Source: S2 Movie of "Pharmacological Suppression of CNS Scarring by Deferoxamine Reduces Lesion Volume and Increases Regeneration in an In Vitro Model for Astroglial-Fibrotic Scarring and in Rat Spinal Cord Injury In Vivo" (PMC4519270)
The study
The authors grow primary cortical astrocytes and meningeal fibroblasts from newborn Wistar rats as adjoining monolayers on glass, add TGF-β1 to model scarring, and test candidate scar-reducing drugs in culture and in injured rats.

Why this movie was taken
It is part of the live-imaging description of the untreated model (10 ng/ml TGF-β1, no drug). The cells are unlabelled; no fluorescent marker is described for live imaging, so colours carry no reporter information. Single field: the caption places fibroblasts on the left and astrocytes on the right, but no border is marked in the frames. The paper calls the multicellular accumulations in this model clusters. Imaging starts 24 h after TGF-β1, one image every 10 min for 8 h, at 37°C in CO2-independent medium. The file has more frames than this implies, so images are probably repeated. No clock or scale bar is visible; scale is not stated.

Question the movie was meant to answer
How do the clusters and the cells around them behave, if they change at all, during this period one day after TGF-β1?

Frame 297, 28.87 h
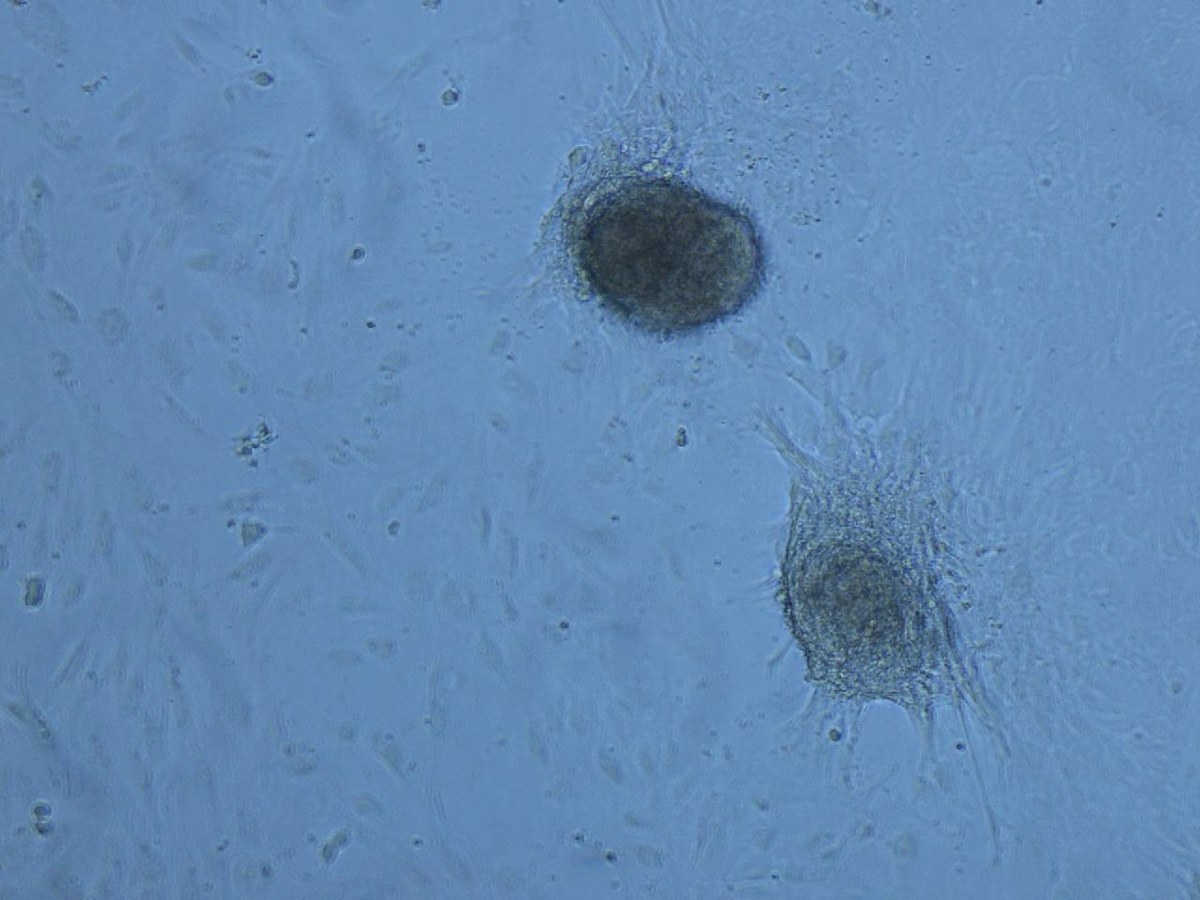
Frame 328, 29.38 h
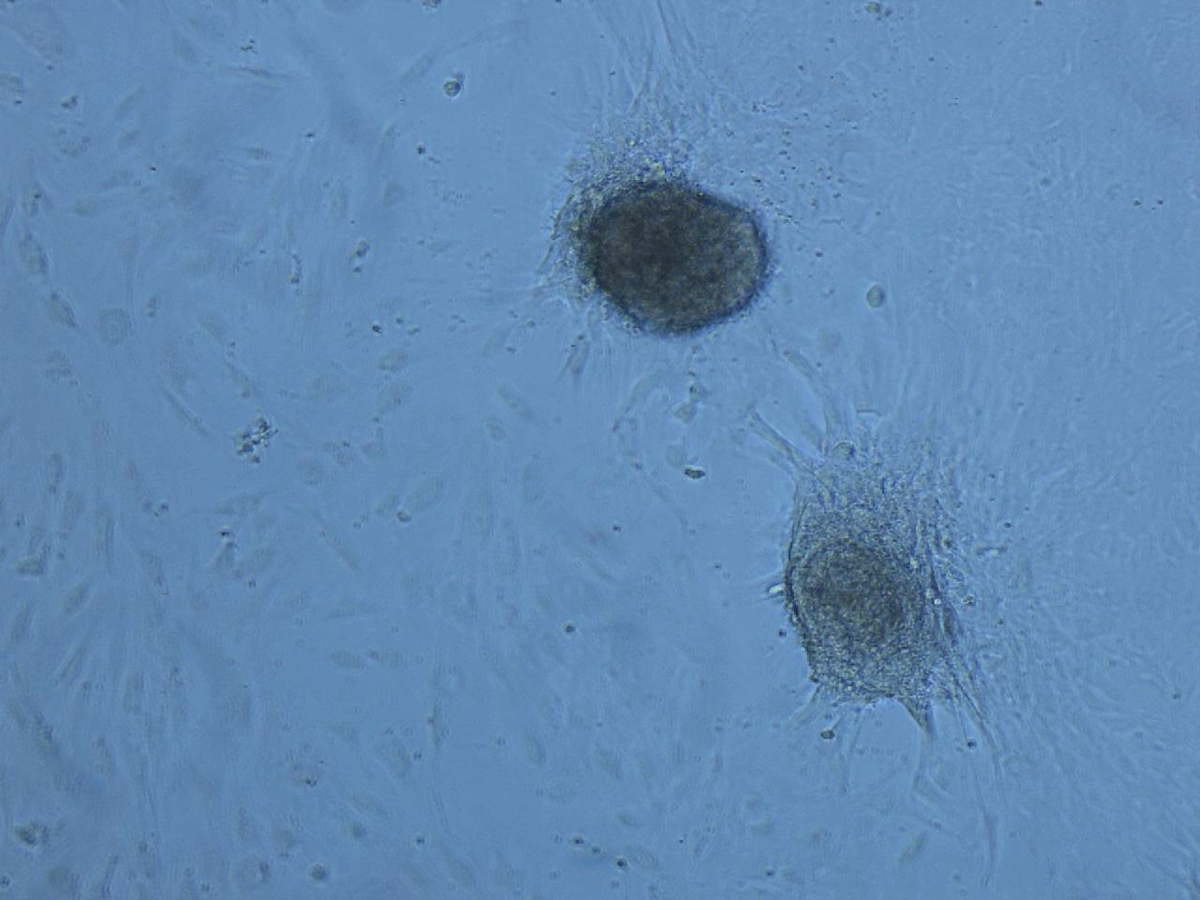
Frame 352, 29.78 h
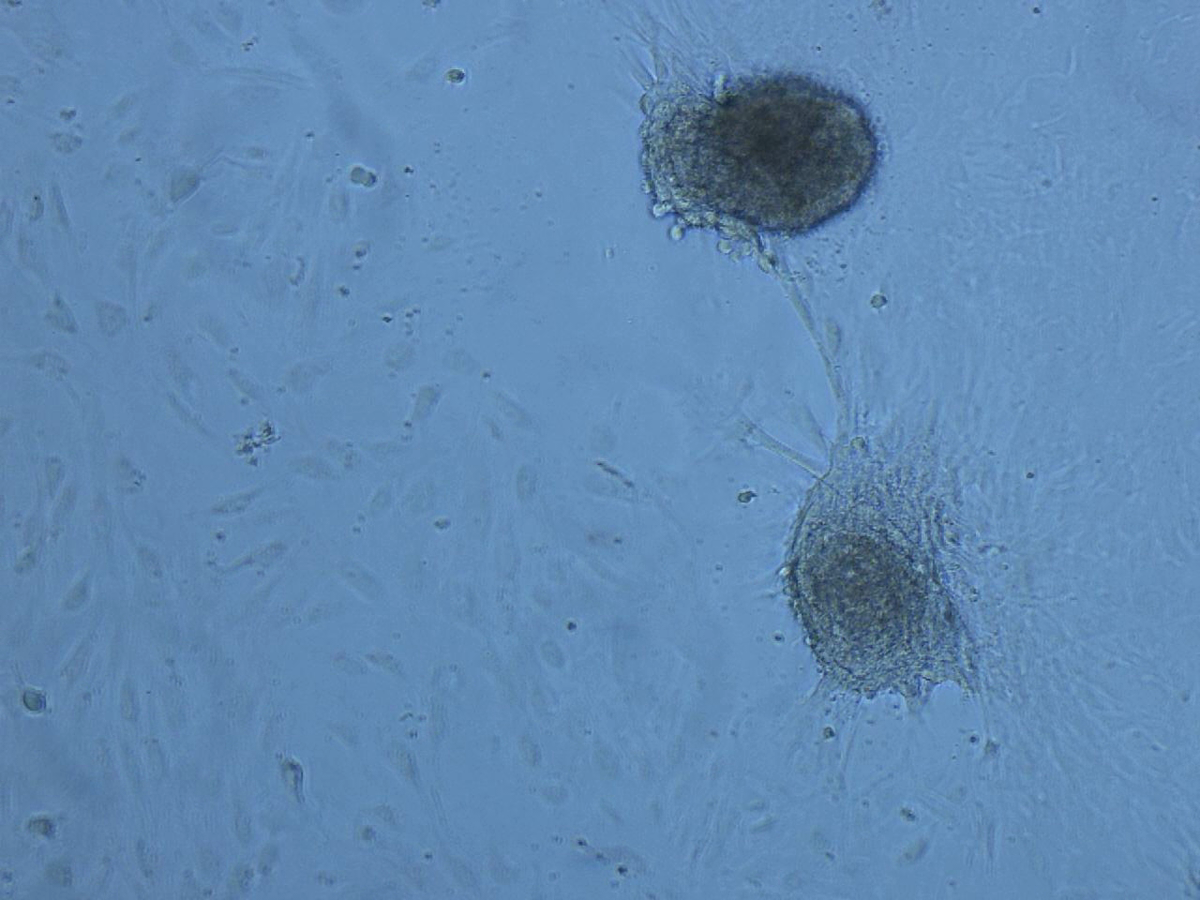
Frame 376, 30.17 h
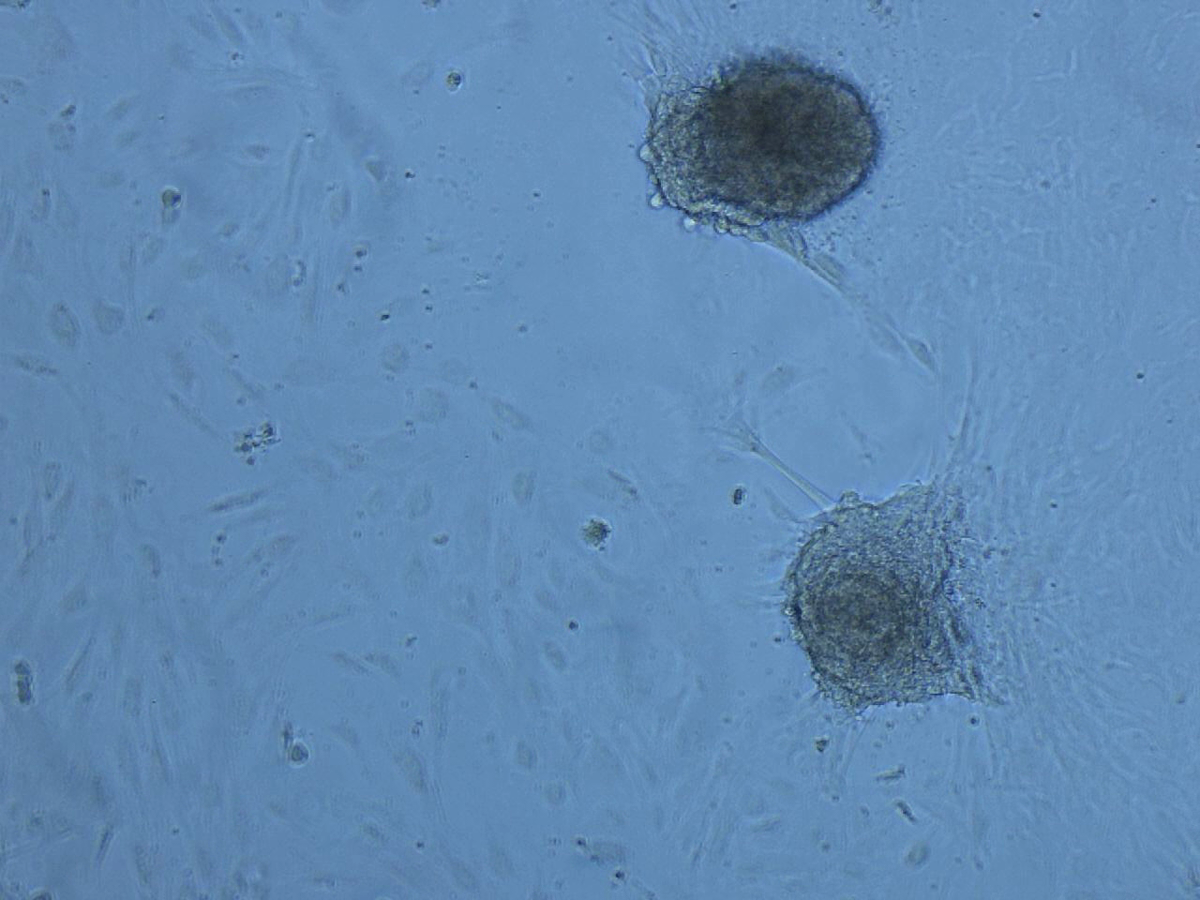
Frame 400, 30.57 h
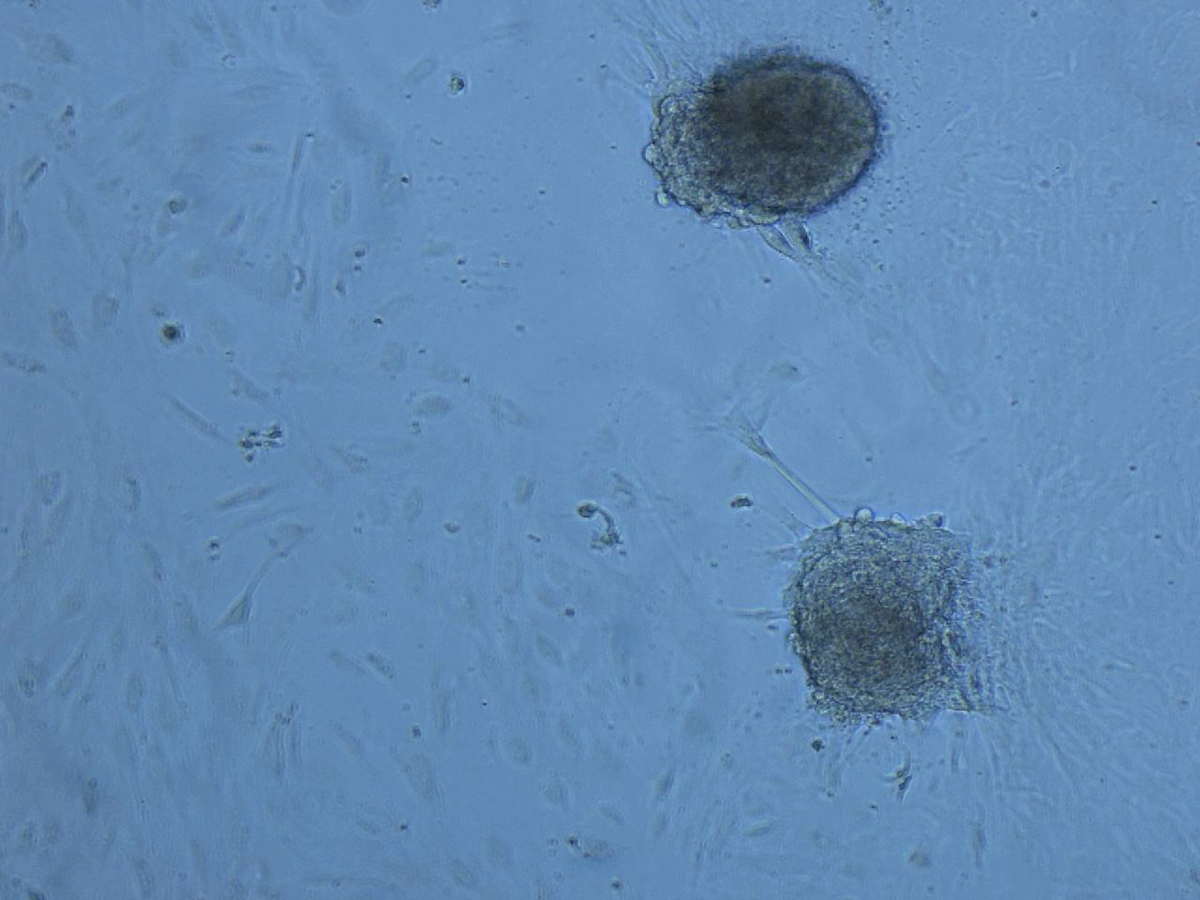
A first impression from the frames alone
The upper cluster may swivel as it jumps, so its new apron could be the old loose end turned round rather than recruited cells. Seen: before the jump the loose granular cells sit on the upper fibroblast-side flank. Immediately after it the pebbled apron sits on the lower fibroblast-side flank, and the long axis has turned in the same sense. Inference: a part-turn about the anchors of the upper sheet would move the fringe to this position without adding any cell. That is a direct rival to the earlier reading that cells of the torn layer were dragged in, which is one of only two claimed gains in the movie. The apron looks broader than the old fringe, so unfolding, rotation and recruitment could all contribute.

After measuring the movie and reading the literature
Jumping scar cluster turns slightly; apron mostly unexplained
In the one sudden jump seen, a clump of scar-forming cells turned its outline by about 15 degrees while its loose fringe shifted by about 48 to 65 degrees and the visible clump grew, so a simple flat swivel of the old fringe probably does not explain the new apron, but whether new cells joined could not be tested.

The test that would decide this cannot be run: no cell can be followed through the jump. Cells are unlabelled, there is no intermediate image, and texture matching, which recovers artificial turns and one of two lower-cluster jumps, performs no better across this jump than a mirrored template. Recruitment, tilt and shear are therefore inferences. There is one jump, in one cluster.

What is seen is clear. Between frames 336 and 337 the upper cluster moves about 132 pixels up and right while the background stays within one pixel and debris sharpness is stable. Loose cells thickest on the upper-left, with a thinner band on the left, give way to a pebbled apron on the left and lower-left. The first reader had the direction right, though the two positions overlap.

Compared with the other 59 image changes, the jump is the largest on outline turn (15 degrees; others at most 6), fringe angle (48-65; others at most 17), core area (+11%; others at most 4.4%) and core plus fringe (+7 to +21%, depending on threshold). Simulated turning of the earlier image fits the outline at 15 degrees and fails at 45 or 60, while the fringe profile fits best near 45. So one rigid, flat turn does not fit both, and it would not enlarge the core.

Several results cut the other way. A 45-degree turn of the fringe alone explains its new profile moderately (r up to 0.73), so old fringe sliding over the core is possible. Fringe area does not rise at the loosest threshold and only just exceeds noise at the middle one; the gain is therefore not a cell count. One bright rim cell may have turned about 27 degrees, but its identity is a guess. Tilt or rounding could raise area and optical density without new cells.

Recruitment remains likely but unproven. The ground beside and beneath the cluster is cleared, and a strand ties the apron's lower margin to the lower cluster. The lower cluster gains rounded cells on a torn edge without a jump.

The paper already describes contraction waves, partial detachment and attached fibroblasts pulled in; I found no mention of rotation there. S1, the only other movie, shows contraction with axis changes of 5-8 degrees and no clear swivel. Fibroblast sheets elsewhere also peel and contract. What remains is a small detail of known behaviour, and a caution against reading recruited cells from outlines.

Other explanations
1. Rigid in-plane swivel of core and old fringe, no cells gained. For: same sense; a bright rim cell at 100 deg (332) has a possible counterpart at 128 deg (340), a 27-28 deg turn if it is the same cell. Against: one angle does not fit both parts. The rim fits 15 deg (r=0.93) and fails at 45 deg (0.43) and 60 deg (-0.02), while the fringe fits best near 45 of the angles simulated; a flat turn does not enlarge the core by 11%. About 8%.
2. Roll, tilt or shear, exposing hidden underside or sliding the old fringe over the core, with little gain. For: core texture match is lost (0.20-0.68 against mirrored null 0.23-0.71) and the brightness pattern too (r=0.09 unrotated), as a tilt would give; the fringe profile fits a 45 deg turn. Against: deformation would also lose the match; no image shows an underside coming into view. About 30%.
3. Recruitment with no body turn, the 15 deg being a change of silhouette. For: the lower cluster's axis moves about 40 deg with shape change. Against: rim turn exceeds all 59 other transitions. About 12%.
4. Stage shift, splice or focus artefact. Against: still debris, stable sharpness. Under 3%.
The remainder, about 47%, is the mixture given as best explanation.

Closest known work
PMC4519270 (opened) is nearest: the same movie and the same kind of event, contraction with attached fibroblasts pulled in. Left as new: one measured jump with a 15 deg outline turn and a larger fringe shift, a detail only.
PMC13274700 (opened, passages): dense fibroblast sheets on PDMS detach from edges and contract; same release and shrinkage, but no TGF-beta clusters, astrocytes or jump.
PMC8111500 (opened, passages): EphB2 in astroglial-fibrotic scars; related setting, no live cluster motion in the passages read.
PMC3599259 (abstract only): contraction of released keratinocyte sheets; different cells.
Searches cover titles and abstracts only, so absence of a swivelling-cluster report is weak evidence.

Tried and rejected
Core texture registration: recovers synthetic turns of 20, -35 and 60 deg and one real jump of the lower cluster (244-252, -12 deg, 0.40 against mirror null 0.29), but it failed on another (444-452, 0.29 against 0.27) and across the upper jump is at or near null. The early hint of 21-30 deg is therefore not used. Single fringe patches also matched at or only slightly above null and with inconsistent angles. A core-brightness turn of -78 deg disagrees with the rim and was rejected. In a check the simulated turns lose fringe area (about 6,500 to 4,600 px at threshold 11) through resampling, so only their angles and profiles are used, not areas. Texture areas for 348 and 356 in a check join the other cluster and were not used. Drift estimates of a check were unreliable and replaced by tiles in a check. Ellipse axes of the nearly round lower cluster are weak evidence. The 50-80 degree range in my first plain sentence had no measurement behind it and is replaced by 48-65.

